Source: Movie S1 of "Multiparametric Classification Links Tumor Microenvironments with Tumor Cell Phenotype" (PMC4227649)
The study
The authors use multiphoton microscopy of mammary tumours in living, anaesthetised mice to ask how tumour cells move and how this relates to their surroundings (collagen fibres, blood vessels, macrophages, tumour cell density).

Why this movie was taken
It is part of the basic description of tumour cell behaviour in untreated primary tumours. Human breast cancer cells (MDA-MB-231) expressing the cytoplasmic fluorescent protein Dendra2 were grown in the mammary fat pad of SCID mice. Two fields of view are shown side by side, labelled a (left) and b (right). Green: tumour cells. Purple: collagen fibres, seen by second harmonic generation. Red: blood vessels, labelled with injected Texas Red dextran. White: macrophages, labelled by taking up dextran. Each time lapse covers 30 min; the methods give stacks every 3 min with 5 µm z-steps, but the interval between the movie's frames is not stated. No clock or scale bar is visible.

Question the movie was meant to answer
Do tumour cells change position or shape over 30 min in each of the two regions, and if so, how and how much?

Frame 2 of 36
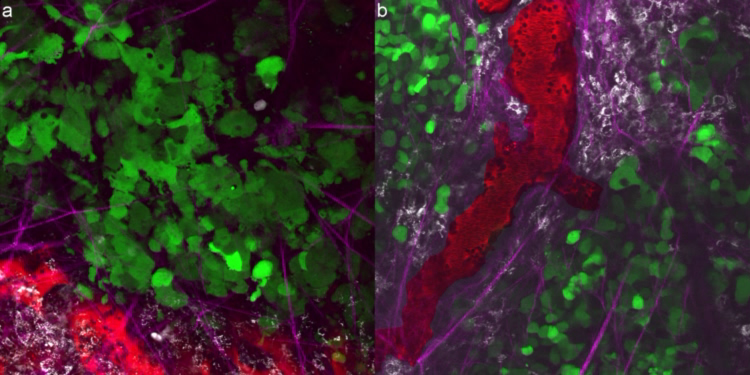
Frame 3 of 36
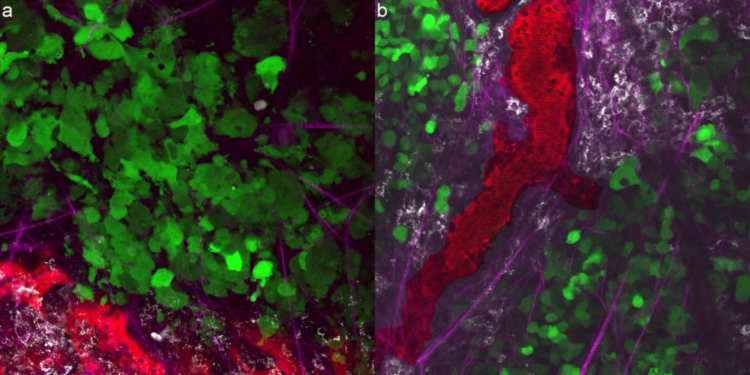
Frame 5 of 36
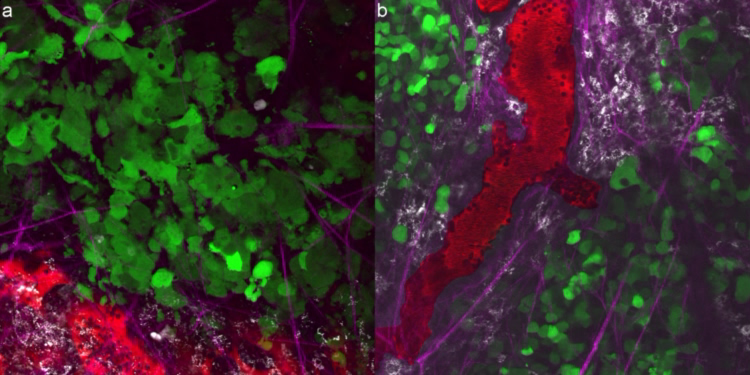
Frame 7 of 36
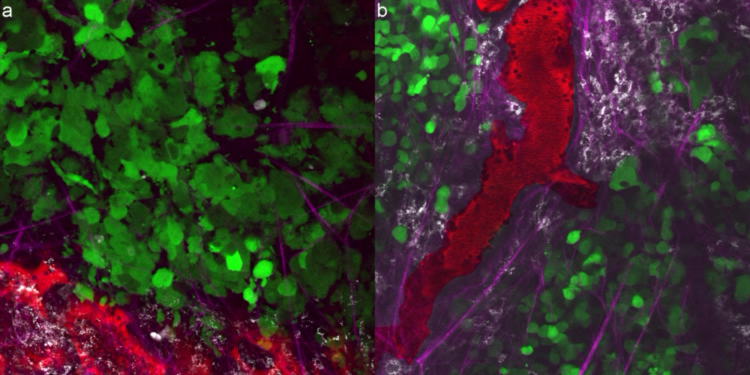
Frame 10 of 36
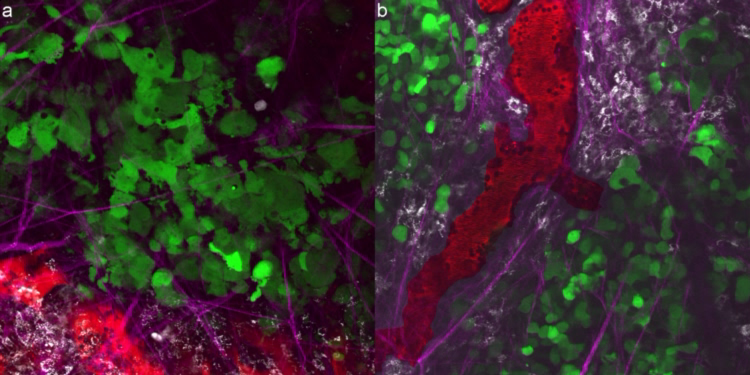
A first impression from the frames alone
A rounded Dendra2 bulb forms on a stalk and overlaps the vessel signal. Seen: a narrow stalk in frame 3 gains a rounded end about half a cell wide by frame 4, and the bulb persists to frame 9 where Dendra2 and dextran signals overlap. Collagen barely changes in the 3-to-4 step, so growth is probably real. Known: tumour cells can enter vessels at sites with perivascular macrophages. Inference: it could be an early intravasating protrusion, a stable bleb, or a lobe lying above or below the vessel. With 5 µm z-steps, overlap does not prove entry.

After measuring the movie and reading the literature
A tumour cell lobe pops out beside vessel
In one tumour cell at the edge of the mass, a rounded lobe on a thin neck appears between two consecutive frames; the red vessel dye it overlaps was there beforehand and is not clearly pushed aside, so the movie does not show entry into a vessel, and the authors' own motion map appears to mark it already.

The decisive test, an orthogonal view of the stack with a vessel-wall label, cannot be run: the movie is flat and the sections are 5 µm apart. Neither entry into the vessel nor its absence can be proved.

What is seen is one bulb on one cell. In frame 3 a tumour cell at the lower border of region a has a narrow stalk; in frame 4 a rounded end sits on it, and it is present in 6 of 9 unique frames. Green at the site rises from 13.9 to 44.6. The tip moves about 5 pixels and then stops.

Focus drifts strongly, so an existing lobe might have been uncovered. Panel-wide, frame 3 matches frame 4 and lies between later frames that show the bulb. Restricting the test to nearby tissue supports this in red and blue, but green only ties, and nearby red differs between frames 3 and 4. Real movement of a cell lobe is likely, not certain; movement in depth would also fit.

The vessel reading lacks positive support. Dextran signal was present before the bulb. Red remains higher at the bulb than around it in 9 of 9 frames, whereas the lobe in Movie S2d is darker than its flanks in 10 of 10. Green bleed-through is negligible. Against my reading, red at the bulb fell to 0.83 in frames 4-6, a little below the neighbouring median of 0.88 but inside its range; it then rose to 1.07 in frames 7-9. My earlier correlation test is weak, since it detects the S2d lobe clearly in only 1 of 10 frames. A lobe beside, above or below the red signal is therefore an inference.

The paper uses region a as its fast-locomotion example. Its Fig 1B paints moved areas blue, and an unlabelled blue blob falls on the bulb by visual coordinate conversion. Figs 2-4 and S1-S2 do not show this bulb. The authors separately report protrusions entering vessels in Movie S2; formation of a stalked bulb at a vessel was seen in 0 of 3 other movies. Vessel-directed protrusions and macrophage-linked intravasation are known (PMC8674234; PMC5129016).

So the shape change is confirmed, early intravasation is possible but unsupported, a stable bleb is untested, and an ordinary motile lobe is the best explanation. What remains new is the timing of one bulb, so interest is low.

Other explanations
1. Early intravasating lobe (about 12%). For: overlies dextran, white macrophage-like signal nearby, a modest red dip in 3 of 6 bulb frames, S2d precedent. Against: red rises in the other 3 of 6; red was there before; tip does not advance after frame 4. A thin lobe or out-of-plane dextran could hide exclusion.
2. Large stable bleb (about 13%). For: necked, rapid onset, then stable for 6 frames (about 15-20 min, inferred). Against: large and long-lived for a bleb (established knowledge). No membrane or actin marker, so untested.
3. Focus or local tilt revealing an existing lobe (about 10%). For: strong drift; nearby green index only ties, nearby red differs between frames 3 and 4. Against: panel-wide bracketing and body correlation 0.99. Adjacent slices unavailable.
4. Bleed-through producing the overlap: rejected.

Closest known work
Nearest: PMC4227649 (opened, passages). Same field and cell; Fig 1B appears to count the bulb area as motion, and S2d shows a clearer lobe in a vessel. Left as new: only the frame-by-frame timing (appears in one step, then holds) of 1 bulb.
PMC8674234 (opened, passages): intravital breast tumour cells with oscillating invadopodia, some directed at a vessel and shown in 3D. Same theme; differs in structure (not described there as a single held bulb in the passages read).
PMC5129016 (opened, passages): states that intravital imaging shows intravasation in mammary tumours only with macrophages at TMEM; differs in studying invadopodium signalling.
PMC9016622 (abstract only): thrombin-induced blebbing of MDA-MB-231; bears on the bleb rival.

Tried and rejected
XY drift: at most 0.1 px. Looping: frames after 9 are copies. Bleed-through: slopes 0.00-0.01. Global focus drift as sole cause: disfavoured, with the nearby green tie against. Red flicker as a test of perfusion: inconclusive, since values near the bulb overlap vessel b and non-vascular tissue. Green-red correlation as an exclusion test: demoted, because it detects the S2d lobe in only 1 of 10 frames. The S1a ring extends off the red band, so its ratio is supportive only.

